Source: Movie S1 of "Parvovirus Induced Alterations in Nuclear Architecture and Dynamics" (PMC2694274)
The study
The authors infect cultured feline kidney cells (NLFK) with canine parvovirus, a small DNA virus that replicates in the nucleus. They use live and fixed-cell fluorescence imaging, photobleaching and computer modelling to study nuclear organisation and the mobility of proteins in the nucleus.

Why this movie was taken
To follow host chromatin over time in living infected cells. The cells stably express histone H2B-ECFP, a chromatin marker; the virus itself is not labelled. Layout, from the printed labels: top left, phase contrast; top right, H2B-ECFP in grey; bottom, larger merge with H2B-ECFP in green over phase contrast. Labels are overlaid on the opening frame, which is dim. Red circles in the last frame are annotations, not signal; the caption does not explain them. Widefield microscope, 40x objective, 37°C and 5% CO2, one image every 5 min, from 5 h to 24 h after infection. No clock or scale bar is visible in the frames supplied. No uninfected control is described for this movie.

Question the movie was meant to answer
Does the distribution of chromatin within the nucleus, or the nucleus itself, change during infection, and if so when and how?

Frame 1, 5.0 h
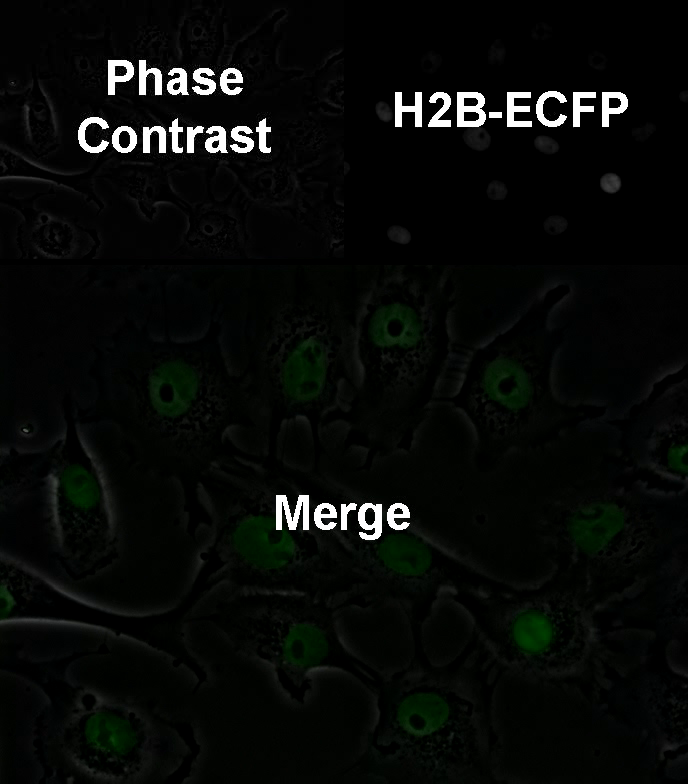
These feline kidney cells are flat, attached and in interphase, and at 5 h after infection their nuclei still look ordinary. Each nucleus holds DNA wound around histones. H2B-ECFP is built into those nucleosomes, so its signal maps where chromatin lies and how densely it is packed. Here chromatin fills smooth, oval nuclei almost to the edge, broken mainly by one or a few dark holes. These are most likely nucleoli, the ribosome-making bodies, which contain little chromatin. Granular cytoplasm, probably rich in organelles, surrounds the nuclei, and thin processes extend from several cells. I see no condensed mitotic chromosomes. One rounder nucleus is clearly brighter, which could reflect higher transgene expression, more DNA or tighter packing.

Canine parvovirus brings a small single-stranded DNA genome into the nucleus. From other work, it must wait for the host's S phase to borrow the replication machinery, and its protein NS1 then drives viral replication in nuclear compartments that expand. The experiment asks whether host chromatin gives way as this happens, and whether the nucleus itself changes. The virus is unlabelled, so this frame cannot show which cells are infected or how far infection has gone; it serves as an early reference, not an uninfected baseline.

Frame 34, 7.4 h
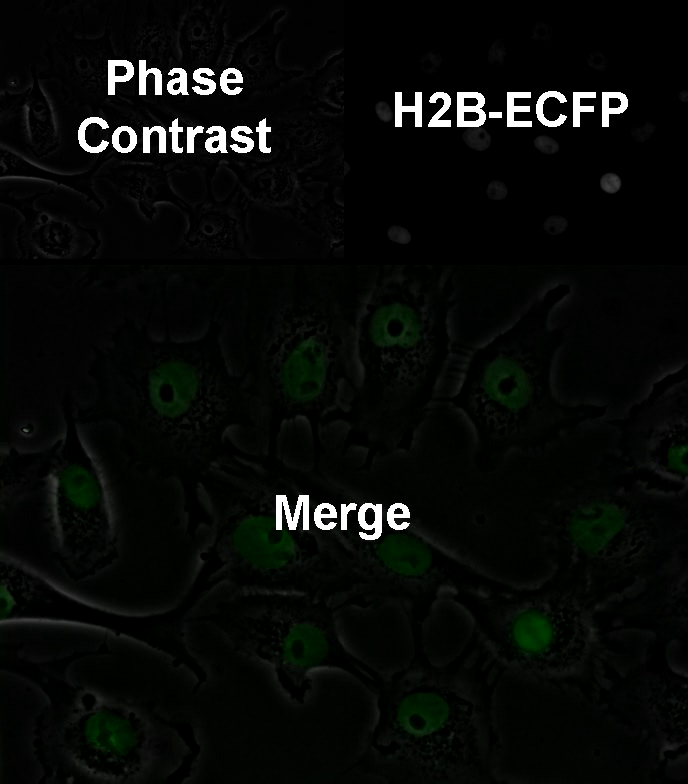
The system shows no visible change: every nucleus keeps the same outline, H2B-ECFP pattern and nucleolar holes, and no cell enters mitosis. I would not take this as evidence that chromatin stays stable for 2.4 h. Living cells at 37°C constantly shuffle organelles, ruffle their edges and turn or shift their nuclei, yet here even the cytoplasmic granules and the thin processes stay in place. The dim picture behind the titles is therefore probably one still held on screen, so the cells are likely still shown at about 5 h, whatever the frame-derived time says.

This leaves open whether the virus has begun replicating or displacing chromatin. The useful reference remains the early one, with chromatin spread through most of each nucleus around its nucleoli; any response to infection has to be judged once the cells visibly move.

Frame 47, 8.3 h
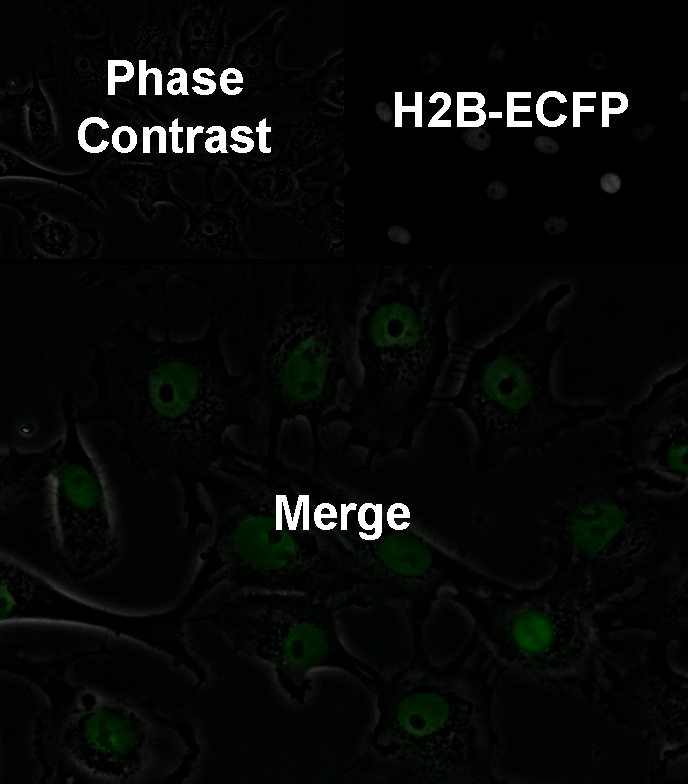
The cells again show no change: each nucleus keeps its outline, H2B-ECFP pattern and nucleolar holes, and the cytoplasmic granules and cell edges around them have not moved. Living cells could hardly keep organelles and margins this still for almost another hour, so this strengthens the earlier reading that a single opening picture is being held under the titles, with the cells still at about 5 h after infection.

The stillness therefore says nothing about whether any cell has entered S phase, begun making viral DNA or started to displace its chromatin. It also means the frame-derived times probably run ahead of the infection here, so the onset of any later chromatin change should be dated cautiously. The baseline is unchanged: interphase nuclei filled with chromatin, except at their probable nucleoli.

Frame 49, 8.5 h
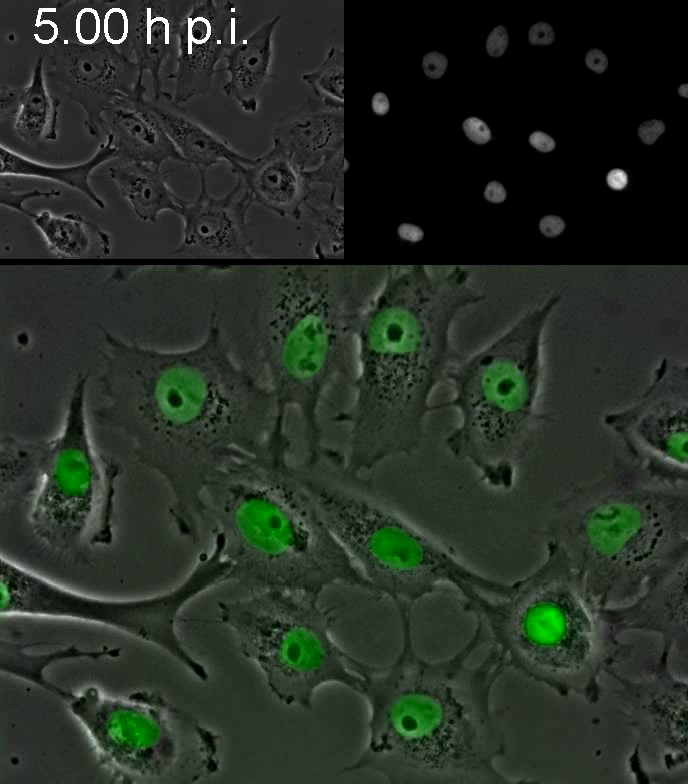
The cells are now shown clearly at a printed 5.00 h after infection, so the real record starts here, and none shows an obvious infection-related change yet. H2B-ECFP chromatin still fills each nucleus nearly to its rim around one or several dark, probably nucleolar, holes, and no nucleus holds condensed mitotic chromosomes. The cells are well spread, with granular cytoplasm gathered around the nuclei and processes reaching neighbours, so they look healthy. The stronger histone signal comes from the title fade ending, not from new histone or compaction. The rounder nucleus is still the brightest.

One correction: several nuclei and cell margins sit slightly differently from the title still, so that picture came from another, unknown moment and was not the 5 h baseline I took it for.

In other work, parvoviral DNA synthesis waits for S phase. Some cells may therefore not yet be replicating virus, but this frame cannot tell.

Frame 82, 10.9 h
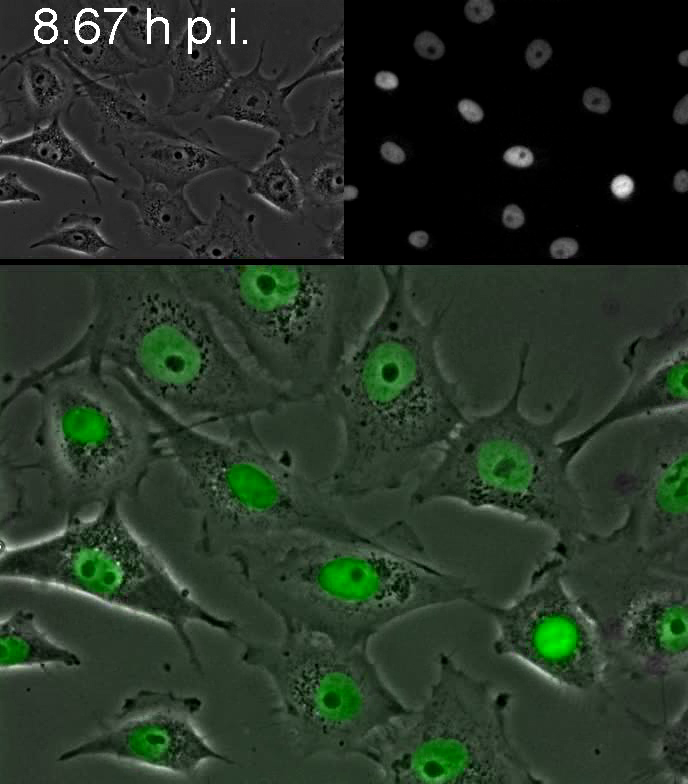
One cell completes mitosis, while the other cells show no clear infection-related change in their chromatin layout up to the printed 8.67 h. The dividing cell still had a round, mottled nucleus at 7.00 h. By 7.33 h it had rounded up and packed its H2B-ECFP chromatin into a tight, bright metaphase plate, and by 7.67 h two separate daughters were already flattening. They have since crawled apart, their chromatin loosening around dark, probably nucleolar, holes.

This cell must have finished its own DNA replication, so it was either uninfected or not yet under viral control. In other work, parvoviral genomes replicate during S phase and infection then arrests the cell in S or G2 (PMC9805091). If the daughters carry virus, they would probably have to reach a new S phase before it could replicate.

The neighbours migrate actively, two sliding closely past each other. Their nuclei turn and travel but keep chromatin spread nearly to the rim, with no growing chromatin-poor centre. Two interphase nuclei that can be followed without a gap have already enlarged in outline by about a fifth to a third since 5.00 h; ordinary growth towards S phase would explain this as well as infection.

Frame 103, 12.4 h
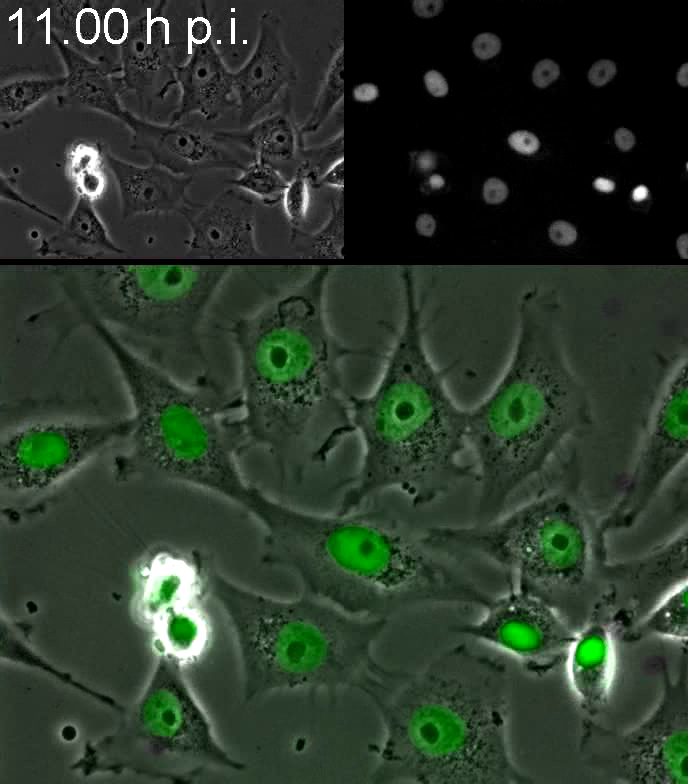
Two cells divide, so this population is still passing through mitosis at 9 to 11 h. The cell with the brightest, roundest nucleus still holds uncondensed chromatin at the printed 9.33 h. By 9.67 h its H2B-ECFP chromatin forms a dense two-lobed mass, probably separating in anaphase, and by 10.00 h there are two rounded daughters, which have started to re-spread by 11.00 h. Its rounder nucleus may therefore have held replicated DNA, though the daughters' continued brightness could also point to high transgene expression or tight packing.

The cell with two large nucleolar holes follows. It narrows, and by 10.33 h its chromatin is clumped and its two holes have given way to a patchy pattern, as expected when chromosomes condense and nucleoli break down in prophase. At 10.67 h it is round and pinched at the waist, with two parallel bars of chromatin drawn apart, which is late anaphase. By 11.00 h it is two rounded bodies with vigorous surface blebs and hazier H2B signal. Blebbing here fits cortical contraction at mitotic exit rather than apoptosis, since the chromosomes had just separated in order; re-spreading would confirm it.

The interphase neighbours keep chromatin spread around their nucleoli, with no clear viral-type displacement.

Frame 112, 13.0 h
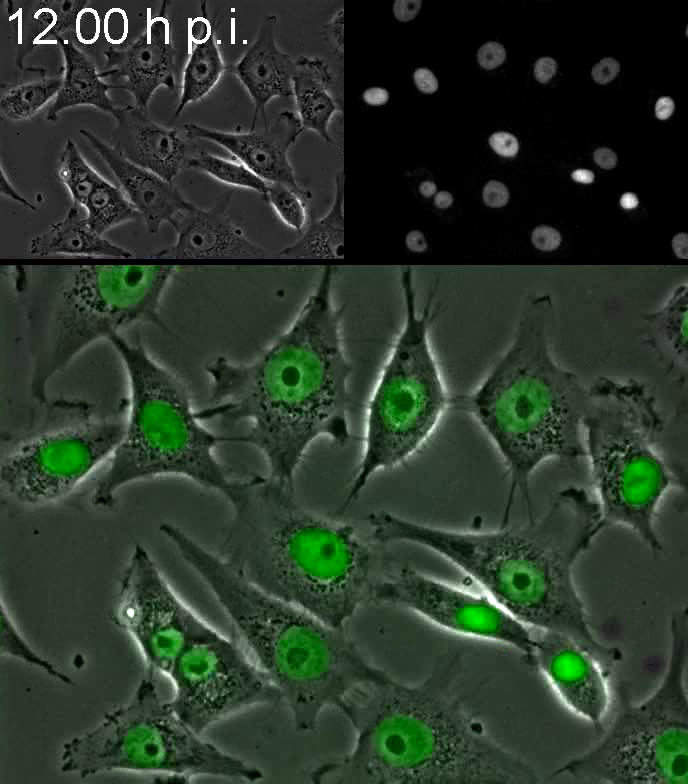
The second dividing cell completes its division: its two blebbing bodies settle back onto the dish and spread between the printed 11.00 and 12.00 h. By 11.33 h the pair is flattening from one side, and by 11.67 h two small nuclei lie side by side in granular cytoplasm. By 12.00 h each is round, with H2B-ECFP chromatin around a dark centre, probably a nucleolus re-forming as chromosomes decondense. This recovery shows that the blebbing was cortical contraction at mitotic exit. The nuclei still lie close together, but a thin seam runs between them from 11.67 h, which suggests that cytokinesis has divided the cytoplasm.

The brighter daughters of the other division elongate; one briefly rounds at 11.67 h, then stretches out again with its nucleus intact. A neighbour narrows to a spindle, either by retracting its edges or in preparation for mitosis.

So no cell death is established, and chromatin elsewhere still fills the nuclei around their nucleoli, without clear viral-type displacement by 12.00 h.

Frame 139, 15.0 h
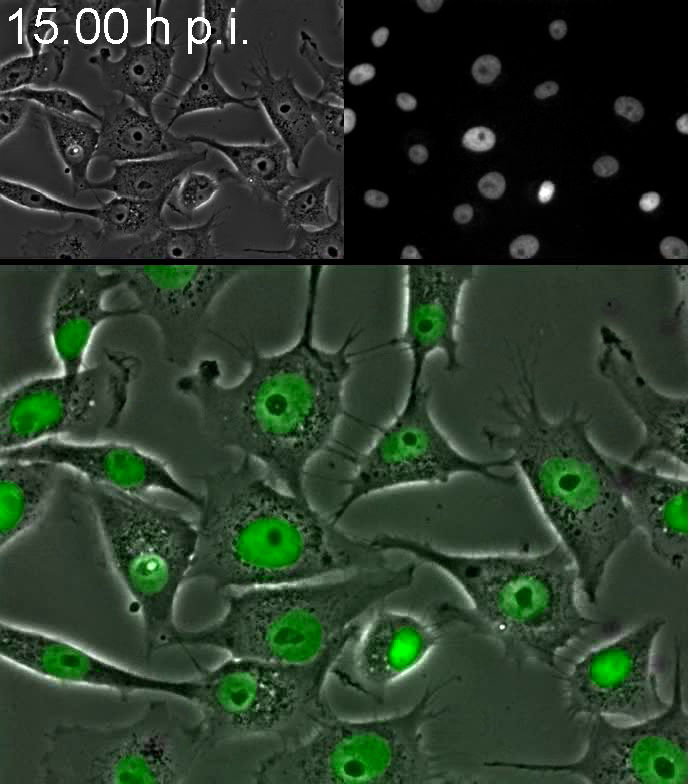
Two more cells divide between the printed 12.00 and 15.00 h, so at least some of this population is still cycling freely. The cell that had narrowed to a spindle was entering mitosis: by 12.33 h it is round, with a few chromosomes still off its H2B-ECFP plate. The plate swings round by 12.67 h, probably with its spindle, while at least one chromosome still lies apart; by 13.00 h it is compact, and by 13.33 h two sets have separated. This wait of 40 min or more fits a spindle checkpoint holding anaphase until the last chromosomes attach. A second cell goes from interphase at 12.33 h to a metaphase plate at 12.67 h and two rounded daughters at 13.00 h. All four daughters re-spread by 14.00 h as their chromatin decondenses.

The earlier closely paired nuclei have moved apart in separate cells, which confirms that their cytokinesis was completed.

These divisions argue against a viral cell-cycle block in those mothers, but not against dormant infection. Non-dividing neighbours keep chromatin spread nearly to the rim, while their nuclei go on enlarging. In one of them the nucleolus-like hole has become larger and irregular, and a phase-dark body fills it, so this is more likely a growing or merging nucleolus than a viral compartment.

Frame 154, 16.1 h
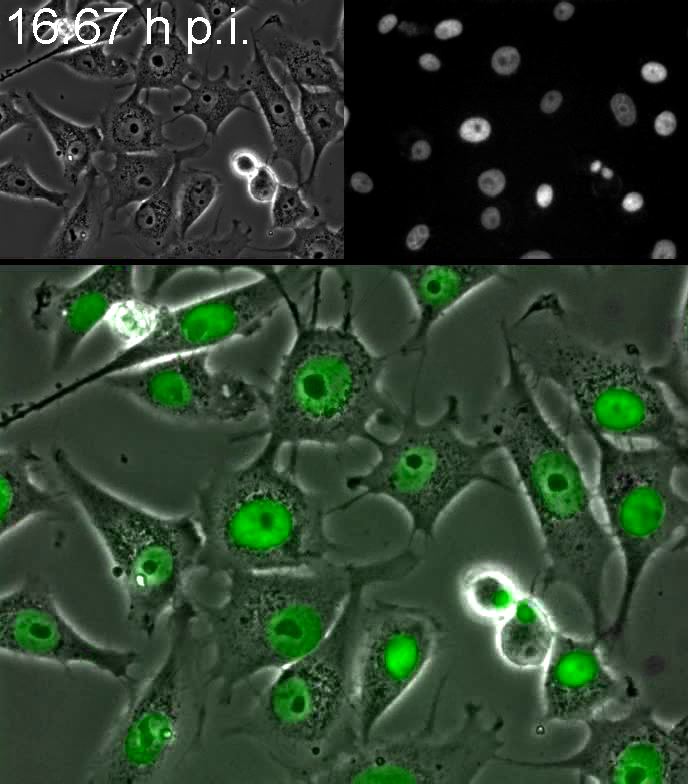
One cell enters mitosis and appears to divide badly between the printed 15.33 and 16.67 h. At 15.33 h it was still spread, with chromatin around a prominent nucleolus-like hole. By 15.67 h it has pulled into a teardrop with hazy, mottled H2B-ECFP, probably condensing chromosomes. By 16.00 h it is pinched into two rounded bodies, each with a small dense chromatin mass, so any metaphase plate came and went between two images. The two masses sit against each other at the junction instead of out at the poles, as if the furrow had closed before the chromosomes were pulled clear. At 16.33 h one half blebs violently, and by 16.67 h two smooth spheres remain, one swollen. Blebbing alone does not mean apoptosis here, because a normally dividing cell did the same at 11.00 h; whether the halves re-spread will settle it. Viral DNA damage could cause such a fault, but so could imaging stress.

A shrivelled, phase-bright body with faint, broken H2B signal, which came into view at 15.33 h, is probably a dead cell lying against its neighbours.

The bright-nucleus daughter that was partly rounded has re-spread. Elsewhere chromatin still fills the nuclei; one nucleus's central hole looks wider and ragged, though shape or focus could explain that.

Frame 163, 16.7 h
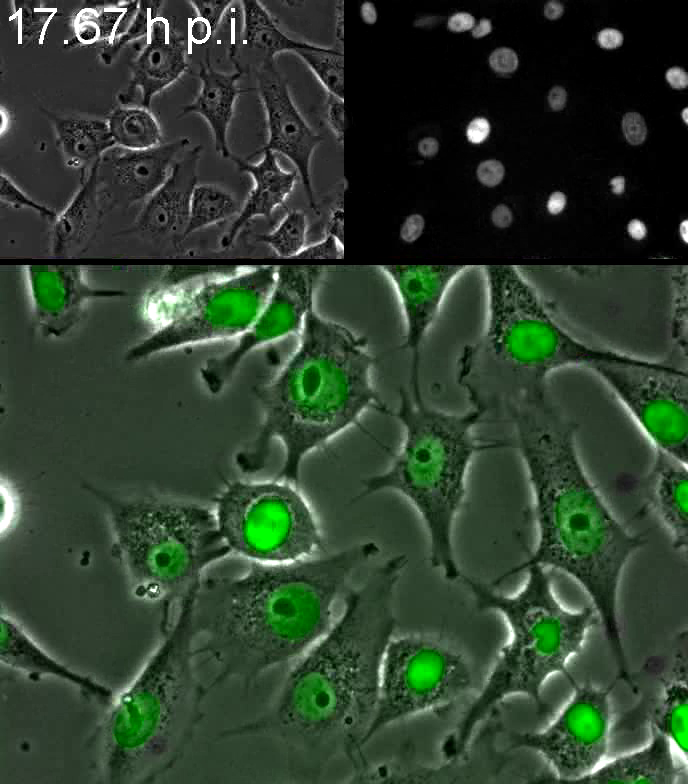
The badly divided cell survives, but its division comes undone. At the printed 17.00 h its two rounded bodies begin to flatten, with their small chromatin masses still side by side at the junction. At 17.33 h they share one spreading outline, and the masses form a single lobed body. At 17.67 h one apparent cell holds a notched nucleus. Cytokinesis has probably failed or regressed because chromatin stayed across the division plane, although two overlapping daughters remain possible. Such a cell would be tetraploid. Viral DNA damage could cause this, but so could imaging stress.

The shrivelled body has not re-spread, which supports death there. A cell with a large, bright nucleus, one of the two that slid past each other early on, retracts and rounds; its nucleus condenses and loses its nucleolar hole, so it is probably in prophase. At one edge of the field another cell rounds up, but its chromatin is not yet in view.

The ragged hole noted earlier is now a sharper oval, and chromatin elsewhere still reaches the nuclear rim.

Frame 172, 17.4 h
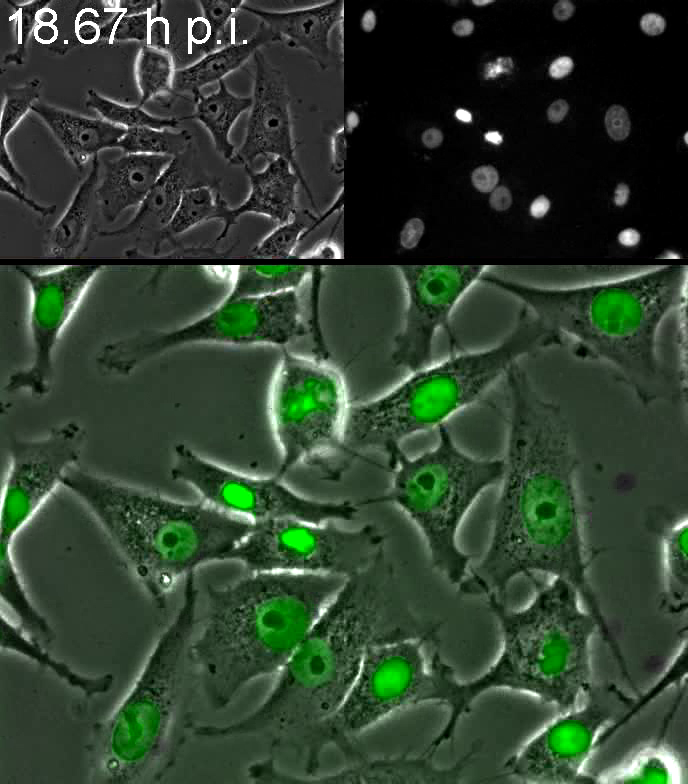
The cell with the large, bright nucleus divides cleanly, and its neighbour with the large oval hole follows it towards mitosis. The bright cell aligns its H2B-ECFP chromosomes on a compact plate by the printed 18.00 h, separates them with a deep furrow between by 18.33 h, and has two flattening daughters by 18.67 h, their chromatin still dense. Its nuclear H2B signal had risen by about 80% since 5 h, which fits a completed round of DNA replication, so this cell was not held by a viral block. A cell at the edge of the field, round with one compact chromatin mass at 18.00 h, is spread again with a smooth nucleus by 18.33 h and has probably divided too.

The neighbour's chromatin turns patchy by 18.33 h as it pulls in its margins, leaving thin, probably retraction, fibres. By 18.67 h it is round, its chromatin gathered into irregular bright clumps, most likely condensed chromosomes in prometaphase.

The cell with the notched nucleus stays single and spread, which favours failed cytokinesis. In one nucleus that has stayed in interphase since 5 h, chromatin now forms a slightly denser ring around a shrinking nucleolus-like hole, the first hint of a lasting rearrangement.

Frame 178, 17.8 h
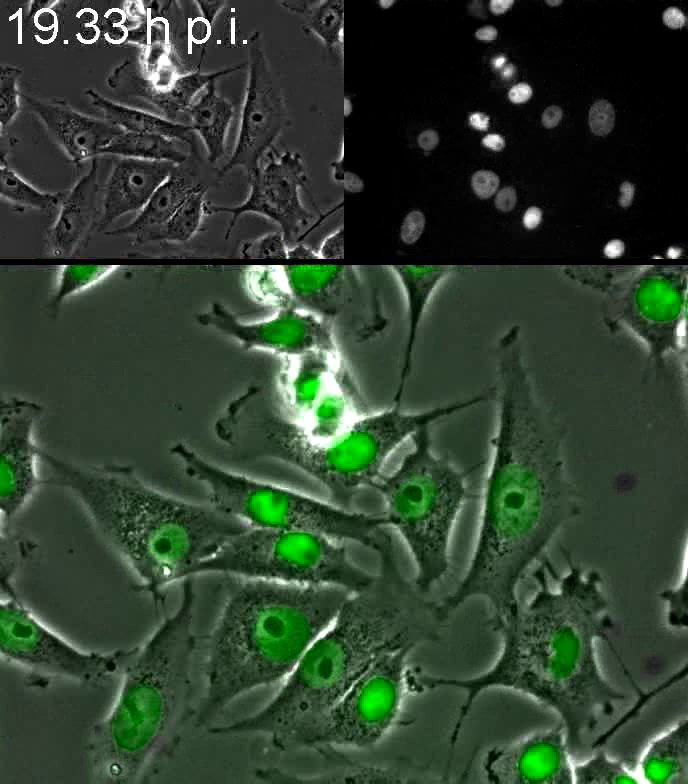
The cell with clumped chromatin goes through metaphase and separates its chromosomes. At the printed 19.00 h it is a smooth sphere with its H2B-ECFP chromatin on a straight plate, and by 19.33 h two separate chromatin masses sit in two knobbly, phase-bright bodies. Going from plate to separated sets within 20 min suggests that the chromosomes attached well enough to satisfy the spindle checkpoint. The knobbly surface fits cortical contraction during mitotic exit, but completed cytokinesis remains to be seen. This is another mother not held by a viral cell-cycle block.

The bright cell's daughters keep flattening and elongating. Their nuclei swell and dim as chromatin decondenses, with small dark indentations, perhaps re-forming nucleoli.

The notched nucleus persists in its spread cell, whose margin now forms finger-like folds. Most other interphase nuclei carry chromatin nearly to the rim. In the large nucleus that has never divided here, the ring of denser chromatin around its shrinking nucleolar hole is clearer. This could be virus-driven rearrangement or a change in nucleolar activity; H2B alone cannot tell.

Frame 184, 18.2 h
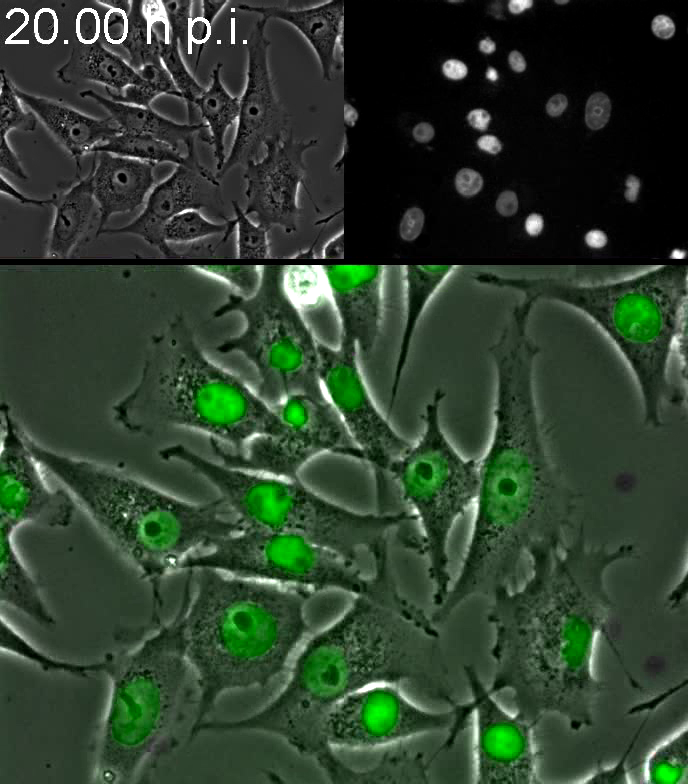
The divided cell leaves mitosis, but its two daughters stay linked: they flatten by the printed 19.67 h and move apart by 20.00 h, each nucleus in its own spreading cytoplasm, with a fine thread running straight from one nucleus to the other. The thread could be a late cytokinetic bridge, which is usual at this stage, or a strand of unseparated chromatin. The daughters recover unevenly. One nucleus is larger and dimmer, as expected when chromosomes decondense, while its sister stays small and bright. The small one carries roughly 85% of its sister's H2B-ECFP signal in about three quarters of the area, so tighter packing explains much of the contrast, and any difference in chromosome share is modest.

Two interphase neighbours migrate past the daughters, carrying intact nuclei. The earlier bright cell's daughters now show clearer dark spots in their chromatin, consistent with nucleoli re-forming. The notched nucleus persists near one edge of its cell, whose finger-like folds have spread into a broader margin. The shrivelled body still has not re-spread, further supporting death.

One large nucleus shows a distinct hole matching a dark body in phase contrast, which favours a nucleolus over a viral compartment.

